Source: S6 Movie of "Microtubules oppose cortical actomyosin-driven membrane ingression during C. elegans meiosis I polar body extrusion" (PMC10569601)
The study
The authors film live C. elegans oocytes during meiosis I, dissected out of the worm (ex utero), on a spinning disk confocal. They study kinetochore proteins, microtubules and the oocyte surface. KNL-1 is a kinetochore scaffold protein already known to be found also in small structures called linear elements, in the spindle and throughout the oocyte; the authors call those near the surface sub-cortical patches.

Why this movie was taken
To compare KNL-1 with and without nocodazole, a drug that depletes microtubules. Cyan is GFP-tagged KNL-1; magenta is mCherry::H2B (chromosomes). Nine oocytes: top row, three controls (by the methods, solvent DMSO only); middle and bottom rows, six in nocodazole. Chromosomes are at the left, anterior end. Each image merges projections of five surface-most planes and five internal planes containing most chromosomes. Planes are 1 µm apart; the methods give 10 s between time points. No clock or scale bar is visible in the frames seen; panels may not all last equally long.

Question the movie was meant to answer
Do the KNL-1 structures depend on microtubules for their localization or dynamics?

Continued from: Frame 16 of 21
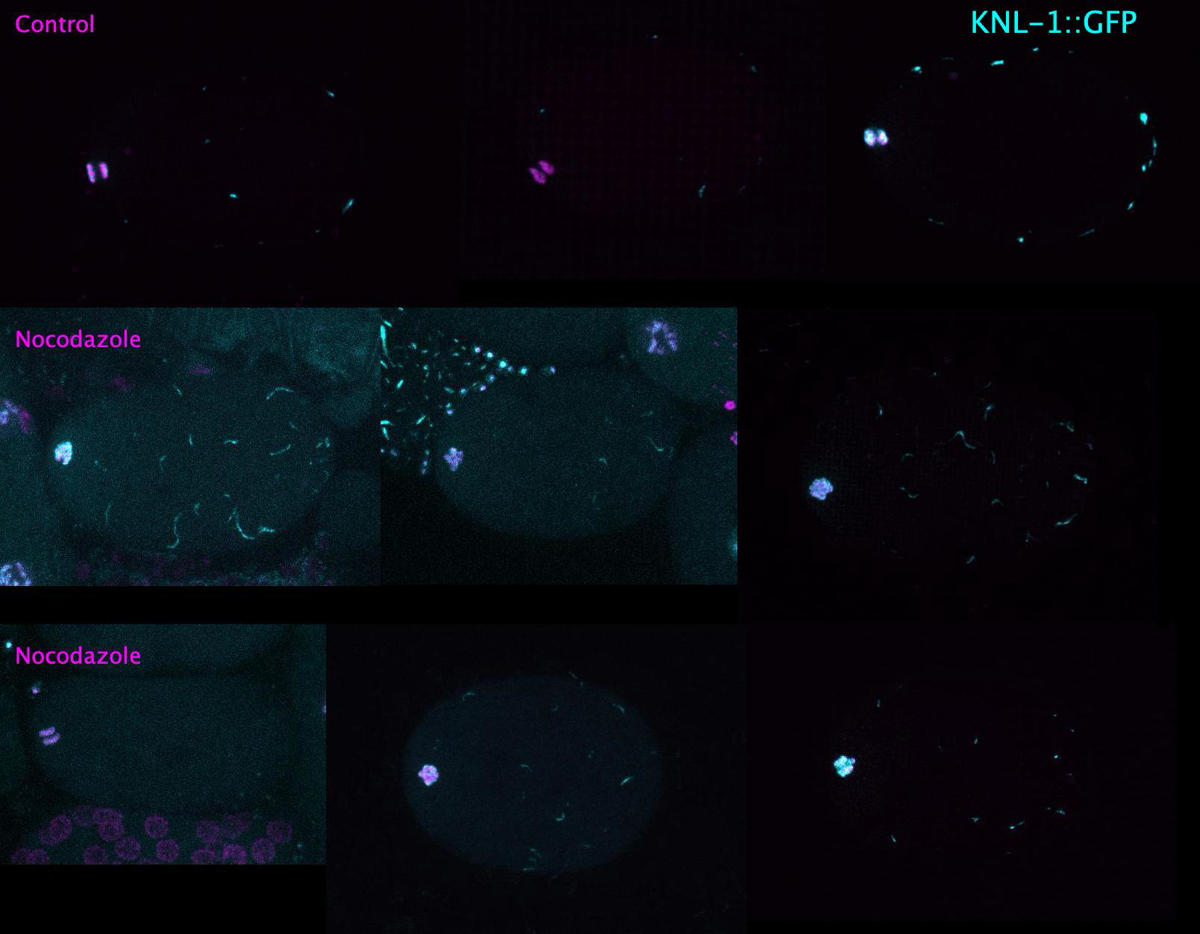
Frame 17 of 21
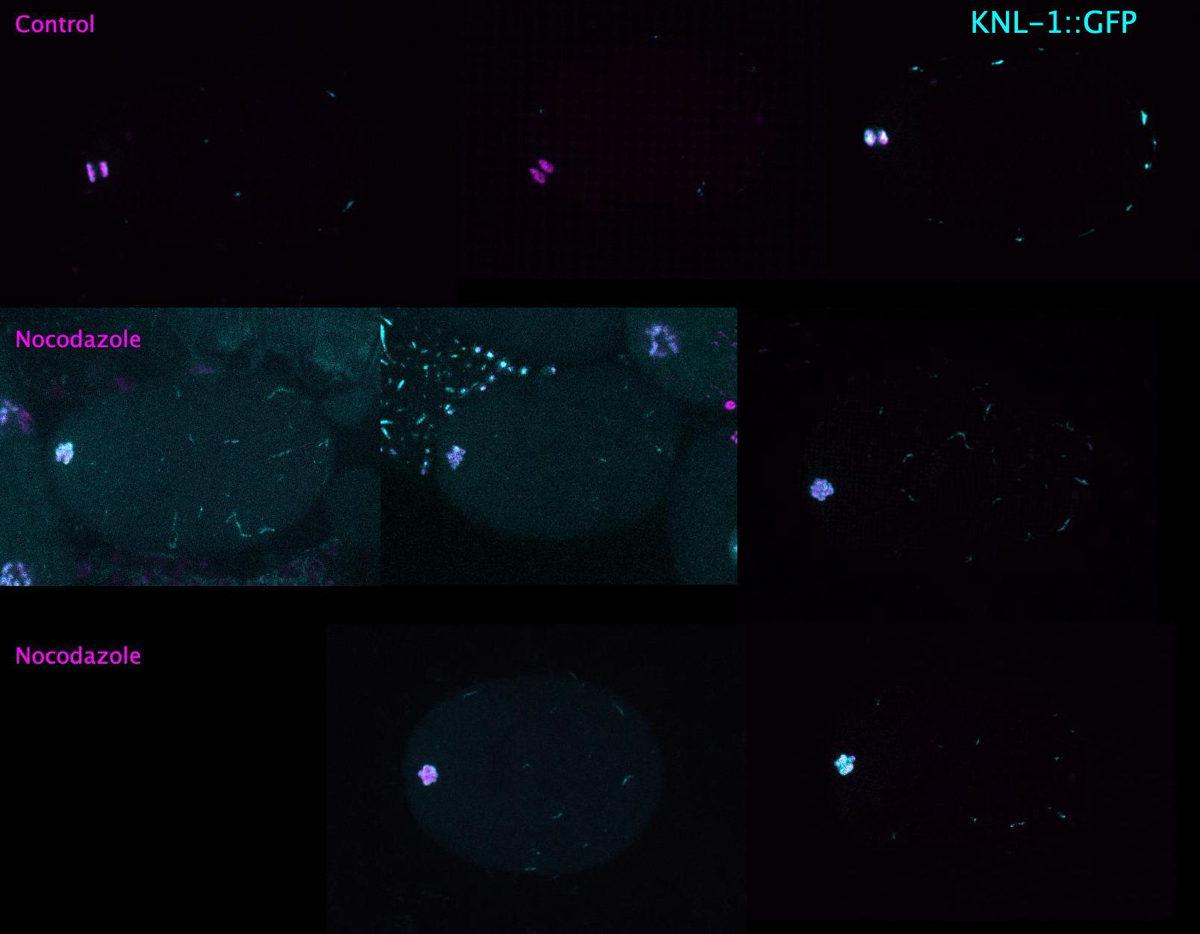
KNL-1 disassembly advances most clearly in the first nocodazole oocyte, where nearly all the rods dim together and the surface loses over half of its remaining signal. The hooked rod becomes a thin, angular, beaded line and the S-shaped rod a straighter broken one, while shorter rods are reduced to dots. Simultaneous weakening along rods scattered over the surface suggests a cell-wide signal, probably a change in kinase and phosphatase activity, that releases subunits along each element. The change in shape could mean that thinned rods bend more easily, or that some stretches have been lost.

The second drug oocyte has only faint remnants left, and the third control's patches also dim, so loss continues with or without the drug. KNL-1 on chromosomes outlasts the surface pool: it remains clear on the chromosomes of the first and last drug oocytes.

The paired H2B masses of the controls go on edging apart. Of the five drug oocytes still in view, four keep single compact clusters, and the last keeps two close bars and a small body whose spacing does not grow. The patch-poor oocyte's recording has ended, so its disappearance is not a biological event, and the fate of its paired bars stays unknown.

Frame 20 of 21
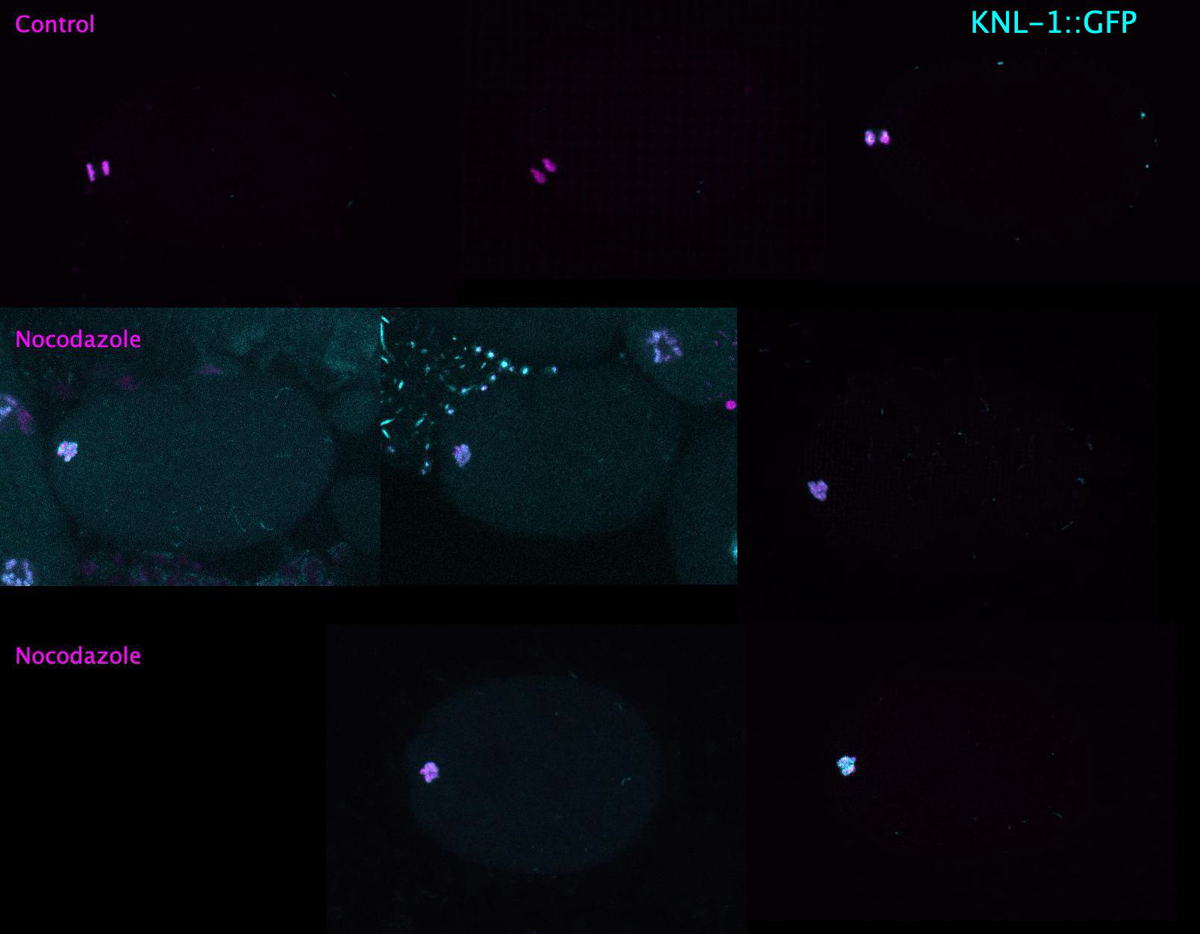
The cell cycle now seems to move on in both conditions, but only the controls drive their chromosomes apart. In all three controls the paired H2B masses move about 15 to 20 per cent farther apart, consistent with anaphase I, which in worm oocytes depends on spindle microtubules between the chromosomes (PMC5684144). Of the five drug oocytes still in view, four keep one cluster. The rosettes in the third and fifth become smaller and less regular, perhaps by shifting, turning or tightening. The last drug oocyte keeps two close bars, but their spacing stays flat or shrinks slightly. Homologs may have come loose there without a spindle to push them apart, although a tilted view of unseparated bivalents would look similar.

The surface KNL-1 assemblies are almost gone everywhere. Remnants fade where they lie, including the hooked rod of the first drug oocyte, rather than gathering at one site. Disassembly therefore probably needs neither an intact microtubule network nor completed segregation, which fits a change in kinase and phosphatase activity.

The last drug oocyte loses its patches while its chromosomes stay rich in KNL-1, so chromosomes probably hold KNL-1 through additional binding sites or release it later.

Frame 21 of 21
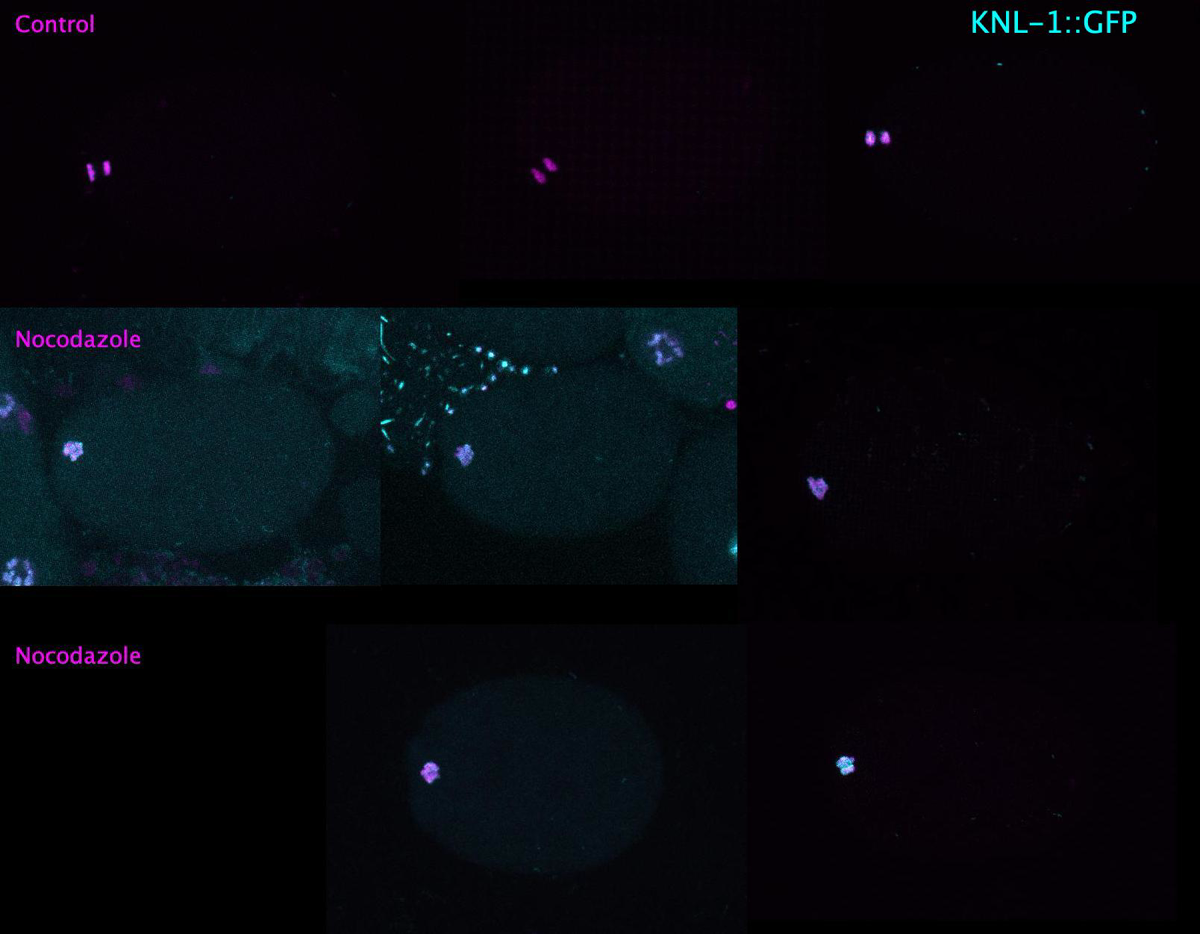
The oocytes are finishing the disassembly of their surface KNL-1. In the first nocodazole oocyte, the last arcs of the hooked rod fade to barely visible traces where they lie, and the few remaining patches dim in the third control. KNL-1 on chromosomes of neighbouring cells beside the first drug oocyte remains bright, so bleaching alone again fits poorly.

The controls' paired H2B masses still creep apart. Among the five drug oocytes in view, four keep single, KNL-1-bearing clusters and the last keeps two close bars that do not separate. In the first of these, the cluster shifts inward from the anterior edge, clearly farther than the fading surface traces move, so the chromosomes move within the cell. They may be carried by cytoplasmic flow because no spindle anchors them.

Overall, KNL-1 can occupy the surface and leave it without an intact microtubule network, probably under cell-cycle control. Microtubules may still influence element length and how elements shrink, since rods were often longer in the drug and mostly thinned at full length. Two drug oocytes showed paired bars, the patch-poor one before its recording ended, but in neither did the bars visibly move apart, so segregation rather than KNL-1 removal is what fails in the drug.

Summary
KNL-1, a kinetochore scaffold, builds two assemblies in these oocytes: a dense coat around the anterior chromosomes and chromosome-free patches or rods at the surface. With no clock, 21 frames span about 200 s only if each is one 10 s time point; skipped time points would make it longer.

At frame 1 both assemblies are present in all nine oocytes. Through about frame 6 most elements keep their shape while shifting, and the patch-poor drug oocyte is already losing patches. Surface KNL-1 falls to half between about frames 10 and 13 in the controls, and between about frames 5 and 14 in the six drug oocytes. H2B splits into two masses by frame 12 in the first two controls and by frame 15 in the third, close to the time their patches disappear. By frame 17 the long drug-treated rods are thin and broken, and by frame 21 almost all surface KNL-1 is gone.

Control chromosome masses keep moving apart to the end. Four drug oocytes keep single clusters. Two others show paired bars, from frames 12 and 14, whose spacing does not steadily grow. The link with anaphase in controls, and the loss in drug oocytes without segregation, suggest that a cell-cycle signal, probably changing kinase and phosphatase activity, drives disassembly.

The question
The movie answers it partly. KNL-1 occupies both surface and chromosomes in nocodazole (frames 1 and 6), and its surface assemblies disappear in both conditions (frames 9 to 21). Neither maintaining their position nor dismantling them therefore appears to require an intact microtubule network. The failure of drug-treated chromosomes to move apart (frames 12 to 21) supports an effective drug, though paired bars in two cells leave room for surviving microtubules.

Some dynamics may depend on microtubules. Patches made smaller movements per frame in the drug than in any control (frames 1 to 8), and rods were often longer. Assembly was not seen. In other work, depleting tubulin before ovulation left linear elements shorter and less mobile, while long-arrested oocytes without microtubules eventually formed long ones (PMC13245919), so drug timing and stage matter. Tubulin is unlabelled and oocytes differ in stage, so modest effects on timing remain possible.

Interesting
1. Rods are longer in four of six drug oocytes (frame 1), and they shrink differently. Tracked drug rods kept much of their length while dimming (frames 9 to 15), whereas a long control rod shortened to a compact bright body first (frames 10 to 15). Microtubules or their motors may limit elongation or compact the elements. Confidence is low to moderate, because stage varies and few control rods are long. Film from ovulation, measure length and intensity at matched stages, and deplete tubulin or dynein.

2. Many drug rods thin along their length, then become beaded (frames 12 to 17), though an arch lost one limb first. Subunits may leave throughout the polymer, triggered cell-wide. Confidence is moderate: KNL-1 on neighbouring chromosomes beside the first drug oocyte does not fade, arguing against bleaching alone. Test with photobleaching of single rods, and with acute CDK-1 or phosphatase inhibition.

3. Chromosomal and surface KNL-1 uncouple. In the second control the chromosomes lose KNL-1 first (frames 6 to 9). In the last drug oocyte the patches go first and the chromosomes stay rich in KNL-1 to the end. Unattached kinetochores may retain KNL-1, or chromosomes may have extra binding sites. Confidence in the difference is moderate, in the cause low, since early chromosomal signal is saturated. Quantify both pools from anaphase onset, with and without MIS-12 or KNL-3 depletion.

